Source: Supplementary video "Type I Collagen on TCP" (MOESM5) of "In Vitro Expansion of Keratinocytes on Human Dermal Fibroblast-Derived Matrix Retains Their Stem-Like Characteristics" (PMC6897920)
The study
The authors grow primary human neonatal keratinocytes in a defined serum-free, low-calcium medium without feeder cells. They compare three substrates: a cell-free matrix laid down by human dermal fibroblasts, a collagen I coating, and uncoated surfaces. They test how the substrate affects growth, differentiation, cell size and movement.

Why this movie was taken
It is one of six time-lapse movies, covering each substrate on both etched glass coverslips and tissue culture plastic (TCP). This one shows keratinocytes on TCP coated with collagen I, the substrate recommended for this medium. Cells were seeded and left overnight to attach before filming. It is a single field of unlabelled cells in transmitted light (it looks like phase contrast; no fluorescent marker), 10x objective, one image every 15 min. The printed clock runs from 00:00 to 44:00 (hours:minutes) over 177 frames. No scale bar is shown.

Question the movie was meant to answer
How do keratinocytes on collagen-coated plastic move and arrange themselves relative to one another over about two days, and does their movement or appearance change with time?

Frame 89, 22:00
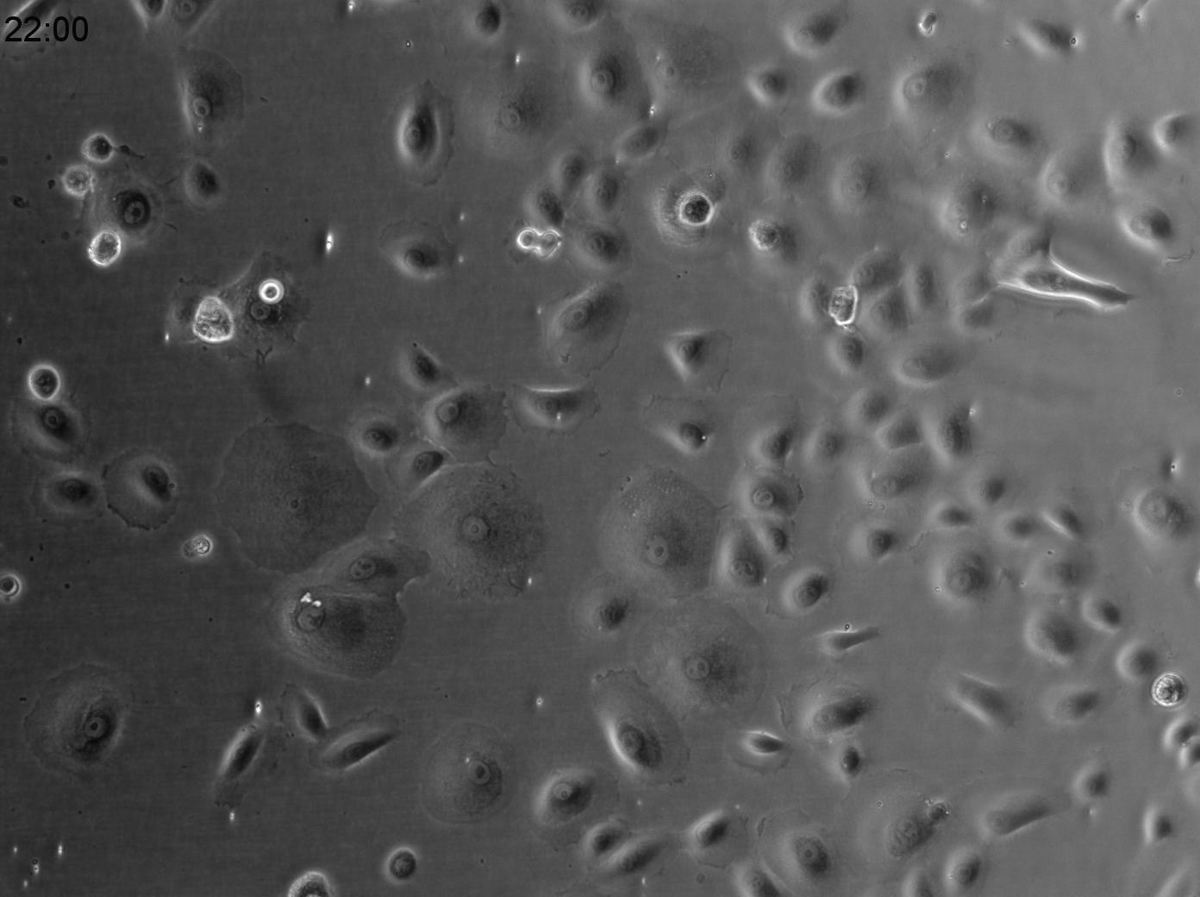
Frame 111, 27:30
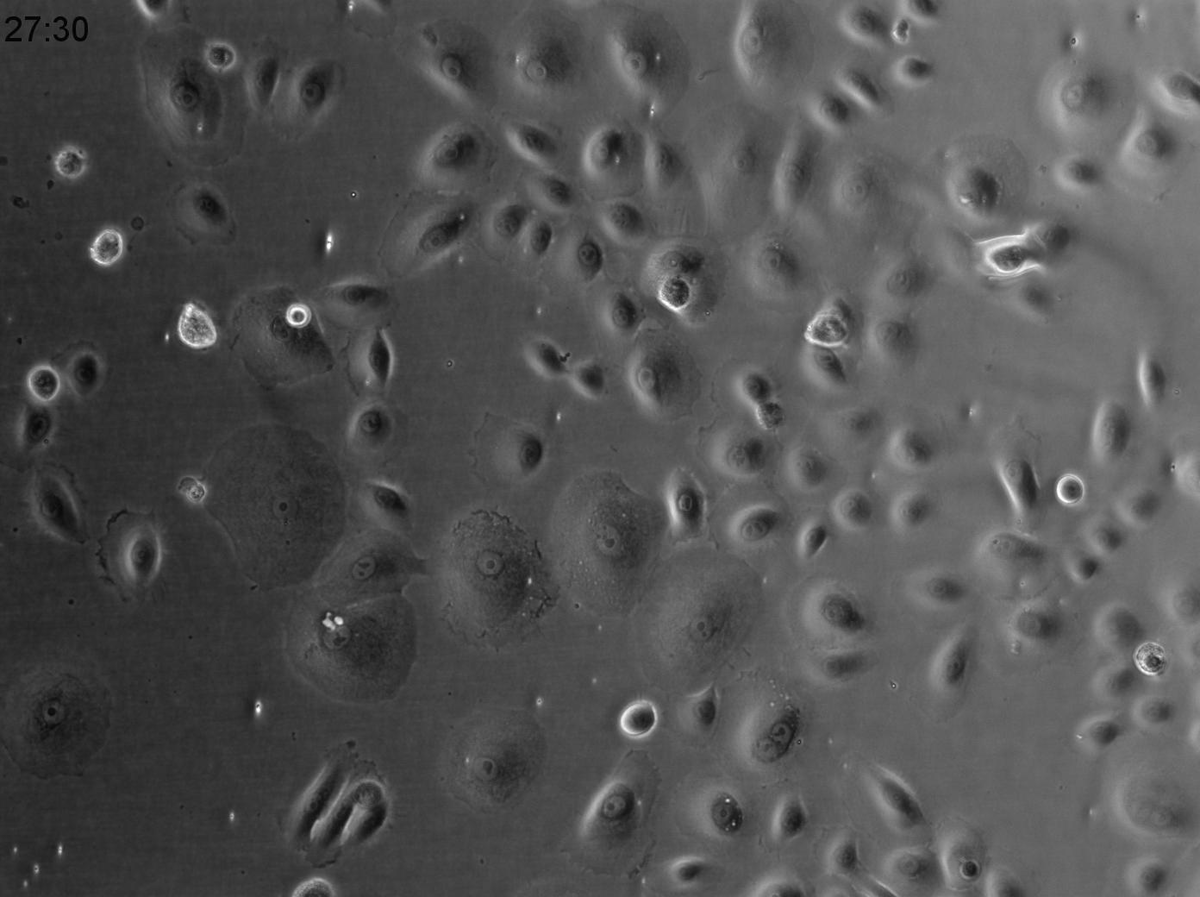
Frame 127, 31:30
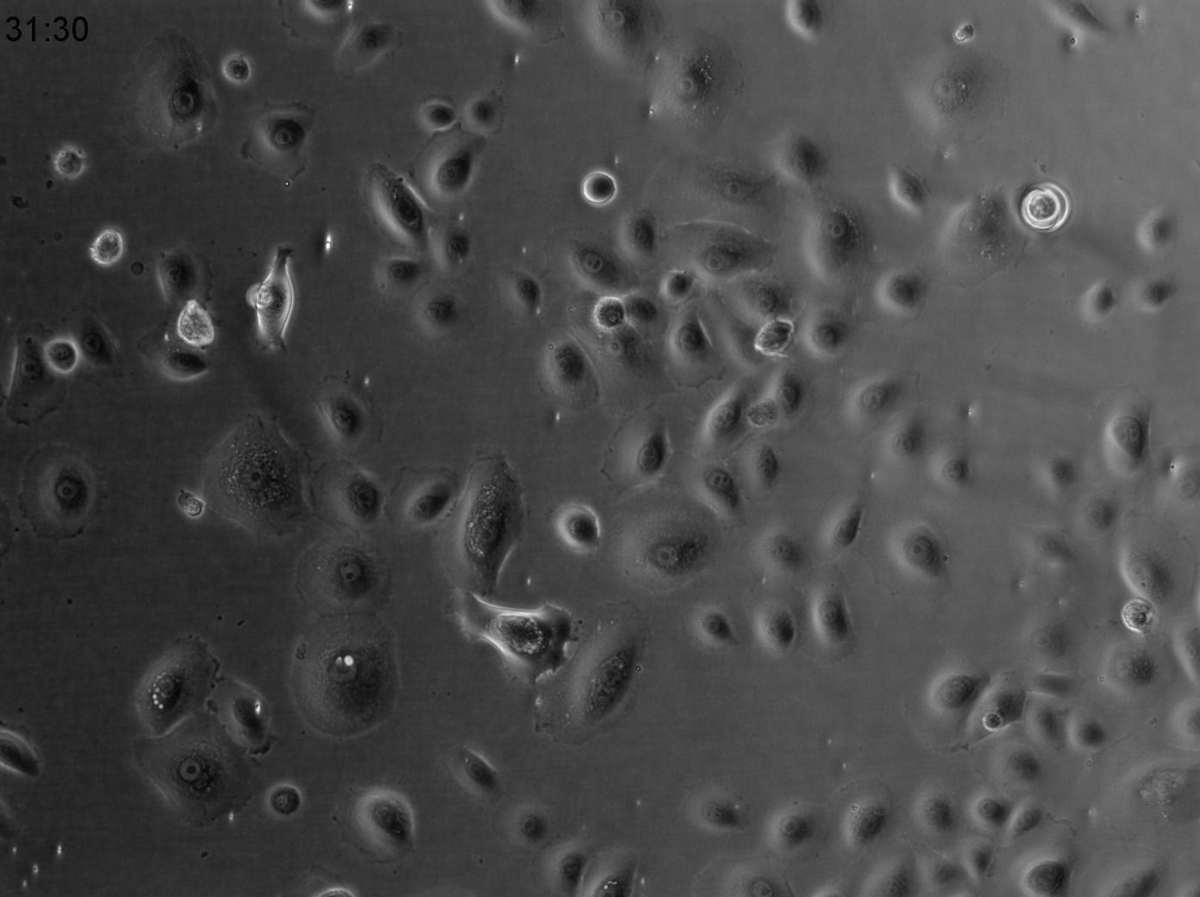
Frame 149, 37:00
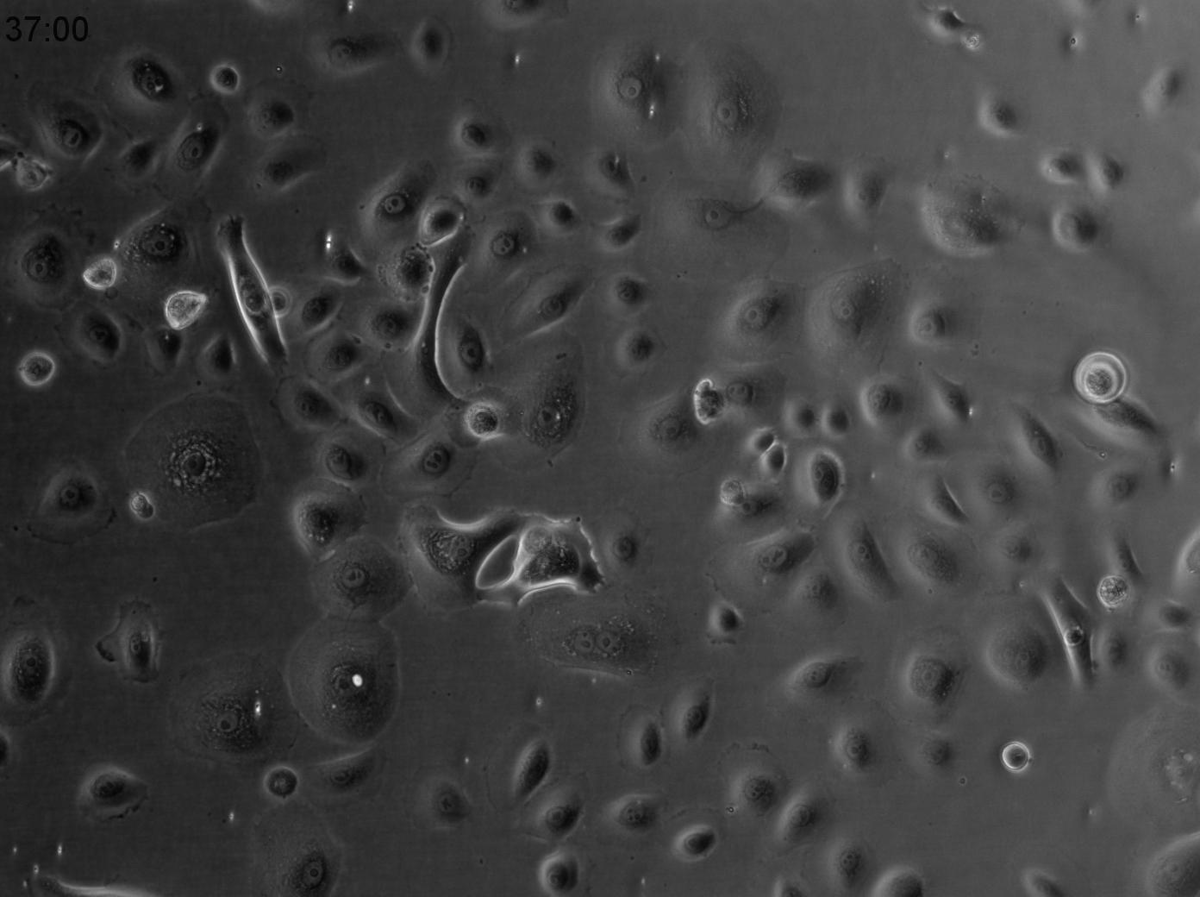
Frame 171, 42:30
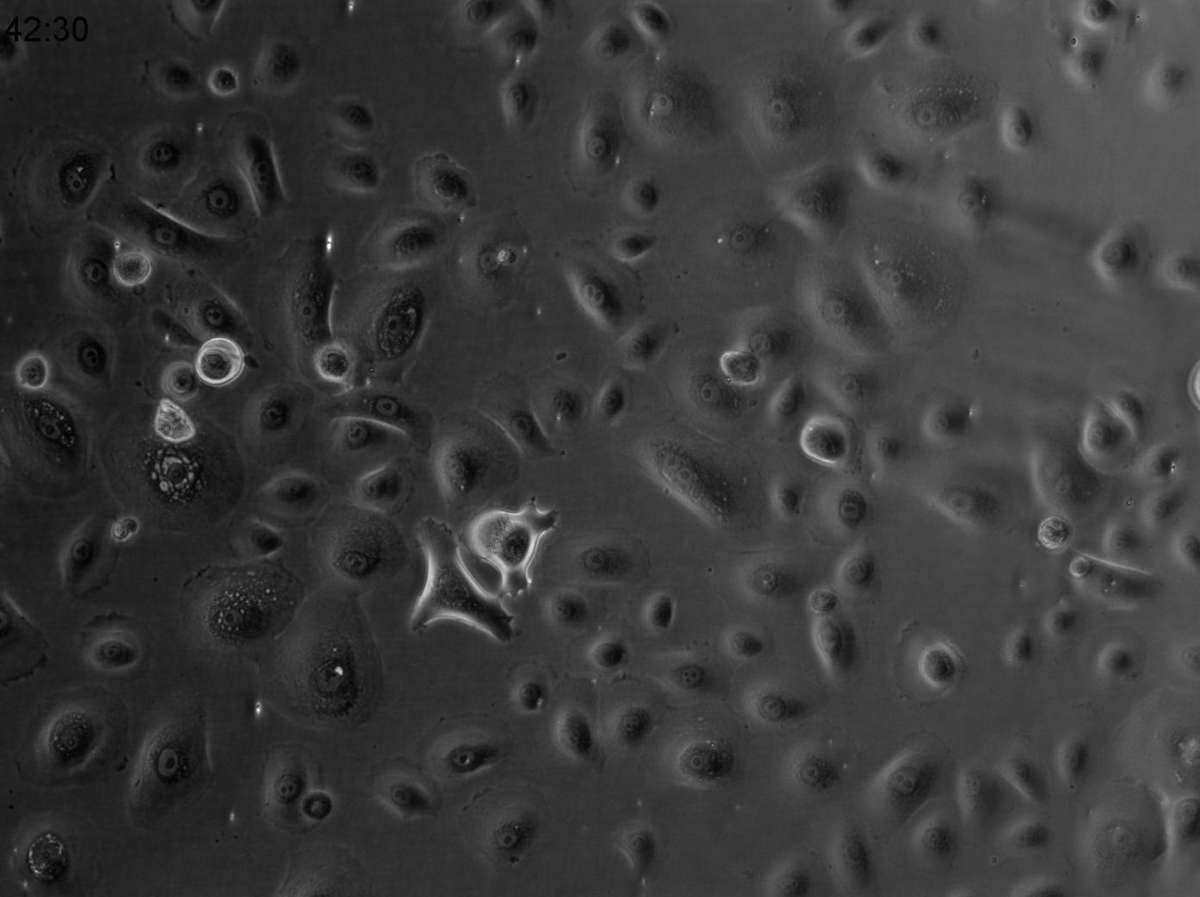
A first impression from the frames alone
A small sphere rides one keratinocyte for about 17 hours, dims as the cell contracts, and may end inside it. Seen: the sphere sits still until about 20:15, then stays with one flat cell through re-spreading, contraction to a spindle and stretching into a strip. It is sharply bright to about 30:00 but grey and translucent from about 31:15. When the strip is replaced by one large round cell at 37:30, no separate small sphere is seen in the sampled frames, and the round cell later shows an inner ring or core (about 40:00 and 44:00). Known: epithelial cells can engulf dead neighbours, and refractility falls when a dead body becomes leaky or is covered by cytoplasm. Inference: the ride may be slow engulfment by a non-professional phagocyte rather than only passive dragging. A sphere sitting on top, or lost, is the main alternative.

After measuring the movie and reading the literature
Dead-looking sphere rides a cell, stays visible outside
A small bright, dead-looking sphere was carried by one skin cell for about 17 hours and dimmed on the way, but just before and just after that cell rounded up the sphere still showed outside its outline, so this movie does not show the cell swallowing it.

Not testable here: whether the sphere was ever under a membrane or in an acidic compartment. No z-stack or dye exists, and this is one sphere on one cell. What can be tested is whether it vanished when the cell rounded up, and it did not.

The sphere sits still beside a fixed bright mark for about 20 hours. A large flat cell spreads under it, and from about 21:00 the two move together through contraction, re-spreading, a spindle and a long strip, while the mark stays put. The ride is real.

So is the dimming, with a qualification. Ring brightness is about 140-177 until 30:15, about 85 by 35-36 h and 49 at 37:15. A stationary body in the same field, not being carried, also loses about 25% from f94 to f142, so part is the field darkening. The sphere loses more, about 45% over a similar span, and its ring widens while the control's does not. That fits a body lifted above focus, but leakage or a covering layer would also dim it. The cause is untested.

The engulfment reading rests on the sphere being gone at 37:30. Looking at every frame from f126 to f153, it projects beyond the cell outline in 20 of 28, is ambiguous in 5 and lies within the outline in 3. Around the rounding itself it is outside in 7 of 7 frames: four before, three after. Against my reading: f127-129 show a double contour astride the cell edge, which could be a shallow cup; the sphere is unseen in f154-155; and a thin skin of cytoplasm would not be visible. A similar ringed body lies beside the round cell from 38:45 and a grey one to the end; continuity is inferred. The core in the round cell coexists with that body and is more simply a nucleus or vacuole.

One of five other movies, Fib-Mat on plastic, has a clear ride: a bright sphere stays with one cell about 7 hours and then moves with another, at constant brightness. It supports passive carriage but also shows that riding need not bring dimming. The screen was not exhaustive.

The paper uses these movies for motility; its text, Figs 4, 5 and 8 and the supplement's legends do not mention this. The nearest opened study found attached corpses on astrocytes entering over days and needed confocal and EM to prove it. I conclude that one adherent body was carried, probably passively; stalled partial uptake remains open but unsupported. Interest is low.

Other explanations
(1) Complete engulfment ending in the round cell: about 0.05. At 37:30 it is contradicted by 3 of 3 frames (f151-153). Left open only by f154-155 and by an inner core in the round cell from f159, crescent-like at f170-177; but that core coexists with a separate small body outside, so is more simply nucleus or vacuole. 
(2) Partial cup or stalled uptake: about 0.12. For: double contour f127-129, frames within the outline, extra dimming. Against: sphere stands out at the side at f126 and f147-150. One phase plane cannot separate it from adhesion; projecting beyond the outline does not exclude a thin cytoplasmic skin. 
(3) Global focus or illumination explains all the dimming: about 0.05; explains part, since a stationary body lost about 25%. 
(4) The body from f156 on is a different one: about 0.3; identity is lost for two frames and the later body has a dark, nucleus-like centre. This does not affect f147-153. 
(5) The sphere is a live rounded cell: about 0.1; immobile for about 20 h and never spread; death itself was not tested. (4) and (5) are not exclusive of the main reading.

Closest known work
Nearest, opened: PMC3312890. Astrocytes gather corpses in time-lapse; 35% of labelled corpses were inside at day 1 and about 70% after two further days, and the authors say time-lapse alone could not tell whether all were inside, so they used confocal, EM and pHrodo. Same: corpses on cells, slow. Differs: astrocytes, uptake proved. Their apparently surface-attached corpses proved ingested, which is a caution against my reading. 
Also opened in passages: PMC6695441, phagocytosis in 21 of 21 normal tissue cell lines (abstract), cell-in-cell about 0.13 per 1000 cells in skin; PMC6193413, keratinocyte uptake of 0.5-1 micrometre beads under FGF7, far smaller cargo. 
Abstract only: PMC11390485, hair follicle stem cells clear dying neighbours; PMC5505699, entosis driven by mitosis. 
Left as new: only one instance of a body carried about 17 h by a keratinocyte in low calcium without shown uptake. One search for surface carriage found no match; limited and mundane.

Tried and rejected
Repeated frames: none in the pairs tested around the event. Stage drift: fixed mark stable when unobscured. My first draft called global dimming negligible; the stationary control body showed about 25% loss, so that was withdrawn. The control's f148 fit was lost and is not used. First automatic screen returned no output, rerun as a check. Searches for keratinocyte uptake of dead cells gave no direct match. Centre fits in overlap frames and after f153 were not trusted; those frames were judged by eye, by one unblinded viewer.

